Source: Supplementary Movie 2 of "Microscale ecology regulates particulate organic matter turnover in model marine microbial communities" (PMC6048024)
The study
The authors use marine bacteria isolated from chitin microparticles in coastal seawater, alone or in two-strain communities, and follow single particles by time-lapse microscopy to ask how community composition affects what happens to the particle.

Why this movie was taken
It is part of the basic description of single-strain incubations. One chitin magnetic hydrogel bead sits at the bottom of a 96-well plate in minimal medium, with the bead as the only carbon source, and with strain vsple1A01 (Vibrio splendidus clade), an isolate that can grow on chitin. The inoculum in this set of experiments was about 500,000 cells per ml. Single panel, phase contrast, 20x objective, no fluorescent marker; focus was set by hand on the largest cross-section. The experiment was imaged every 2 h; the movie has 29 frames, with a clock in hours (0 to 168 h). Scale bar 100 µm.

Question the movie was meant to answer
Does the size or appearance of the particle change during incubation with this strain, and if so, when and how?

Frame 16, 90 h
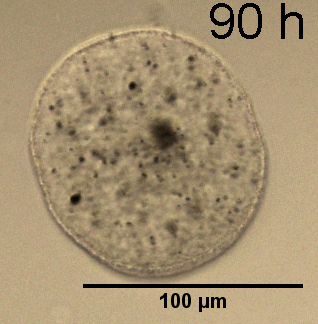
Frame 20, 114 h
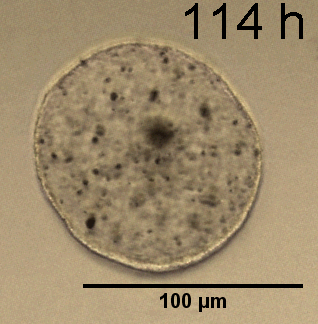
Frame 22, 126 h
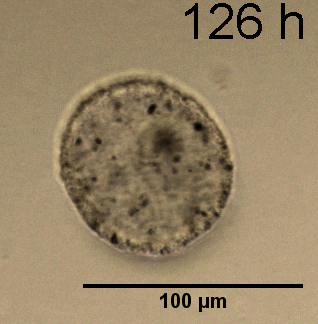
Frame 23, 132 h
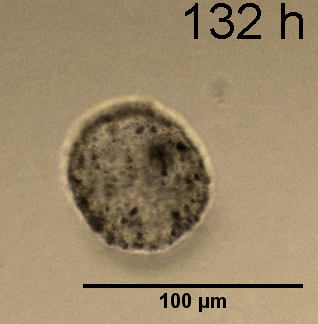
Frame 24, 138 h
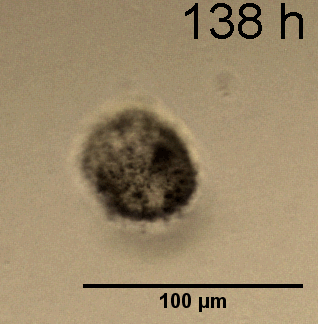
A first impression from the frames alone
Erosion switches within one interval from barely measurable to a nearly constant linear retreat. Seen: diameter drops about 5 µm in total up to 114 h, then runs about 105, 91, 80, 66, 52 µm at 6 h steps, so the radius shrinks by about 1 µm per hour with no clear acceleration. Established: zero-order surface hydrolysis gives a constant radial rate when the surface is saturated. Inference: exponential growth alone should give a gradual acceleration. A kink followed by a constant rate suggests a threshold (cell density, chitinase induction, or a crosslink-cutting limit of the gel) and then quick saturation. At a constant radial rate, sugar release per hour falls with bead area, so the population would be fed most at the start of the rapid phase.

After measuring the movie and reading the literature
Chitin bead erodes slowly, then abruptly loses its shell
In the one filmed bead, a chitin gel eaten by Vibrio kept its size for about 85 h, thinned very slowly to 114 h, then suddenly lost about 1 µm of radius per hour; grains trapped in the gel show that the first 6 h of the fast phase removed the outer layer while the inside kept its size, and that the inside shrank only later.

What cannot be settled comes first. This is one bead at 6 h steps; the only other movie has no time axis; enzyme, polymer mass and attached cells were not measured. The cause of the jump is untested.

The first reader said that erosion of the bead switches within one interval from almost nothing to a nearly constant retreat. For this bead that is right. Diameter stays at 110-111 µm to 84 h, falls to 104.3 µm by 114 h, then to 91.3, 79.1, 66.0 and 52.1 µm, and stops. Radial rate jumps from 0.17 to 1.08 µm/h and stays at 1.0-1.16 in 4 of 4 intervals. The slow loss from about 90 h is real (scatter 0.09 µm) and itself speeds up. A two-kink line fits best, but other outlines allow a 15-20% drift.

Grains trapped in the gel show what is moving. From 114 to 120 h the margin shrank 12%, yet 8 of 8 central and mid-radius discs kept their size to within 2%. Near the rim, small discs could not decide. So the first fast interval is loss of the outer layer and not whole-gel contraction. From 120 to 126 h the sub-discs disagree (0.80-1.00), and by 126-132 h the interior contracts (0.86-0.90), while grains crowd the rim. The steady outline speed therefore covers two processes and should not be read as one zero-order reaction. I had suspected that interior swelling hides the slow loss; a control interval shows almost as much spread, so this is only suggestive.

The paper reports the lag and abrupt collapse and proposes a critical amount of polymer degraded. Its DNA curve rises without a step and levels off around collapse, and half-life is linear in log inoculum; both speak against a density switch, and the first against a feeding peak at the start of rapid loss. Its volume curves for other inocula do not support a general constant rate: by eye, 1 of 4 is near-constant and 3 of 4 accelerate at onset, though averaging may blur kinks. Fig. 1c also looks more abrupt than its own movie.

I favour failure of a weakened outer gel followed by compaction, about even odds; plain surface hydrolysis is the main rival. Chitinase on cell-free beads with grain tracking every 2 h would decide. The main finding is in the source paper; what remains new is the order of outer loss and interior contraction, in one bead.

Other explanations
1. Saturated zero-order surface hydrolysis (first reader), about 25%. For: slope 1.08 ± 0.01 µm/h; interior keeps its size at 114-120 h. Against: interior contracts by 126-132 h, so the steady speed covers two modes; does not by itself explain the jump.
2. Cell-density or chitinase-induction switch, about 12%. For: sharp jump. Against: bulk DNA shows no step; half-life is linear in log inoculum, read by the authors as no cooperativity. Enzyme was not measured, so not excluded.
3. Growth-proportional consumption, the paper's model (dR/dt = -pB; Supp. Fig. 6), about 8% as the whole account of size. V = 1 - A·exp(bt), 2 free parameters, RMS 0.055 with patterned residuals; two kinks, 5 parameters, 0.008. Measured volume loss per hour falls through the fast phase (32,463 to 12,763 µm³/h), where the model rises. A fit with the DNA growth rate fixed hit its search limit and is not used as evidence. The model concerns resource, not volume, so it may still hold for mass.
4. Uniform contraction of the whole gel from 114 h, under 5%. Speaks against: 8 of 8 discs at 114-120 h. It cannot be excluded after 120 h, where it contributes.
5. Focus, tilt, splicing or scale, under 5%. Outline SD 0.09 µm over 6-42 h although the bead shifts; no repeated frames; scale bar 220 px in frame 1 and constant by eye. Focus and tilt do weaken the interior matches after 120 h.

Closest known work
Nearest: PMC6048024 (opened, source). Same bead; reports lag, abrupt collapse, swelling and a critical-polymer threshold. Left as new, for one bead: slow margin loss from about 90 h, the radial rates, and grain evidence that outer loss precedes interior contraction.
PMC4915023 (opened): the chitin microparticle system; passages searched give no single-bead shrinkage kinetics.
PMC10134806 (opened): metabolic model of strain 1A01; passages found give no bead kinetics.
PMC11493405 (opened): V. cyclitrophicus on alginate; passages found do not treat particle radius.
PMC7564644 (not opened, abstract): chitinase regulation in V. parahaemolyticus, relevant to rival 2.
Ten searches found no two-step radial retreat of a chitin bead; they cover only open titles and abstracts. From memory, unchecked: later 1A01 chitin-growth work and alginate-particle shrinkage studies may be closer.

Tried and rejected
First segmentation missed the bright upper margin before about 108 h and was replaced (a check → 12). Patch-RANSAC scales after 120 h had few inliers (105 of 796, 75 of 537, 27 of 313) and were replaced by disc scans with a wrong-rotation null. Interior scale at 132-138 h equals null. Small outer sub-discs at 114-120 h do not discriminate. Interior swelling masking the slow erosion was demoted: controls reach 1.02 too. Exponential, sigmoid and linear-volume fits were worse. The fixed-growth-rate model fit hit its bound and was dropped. Fig. 2c values are read by eye.

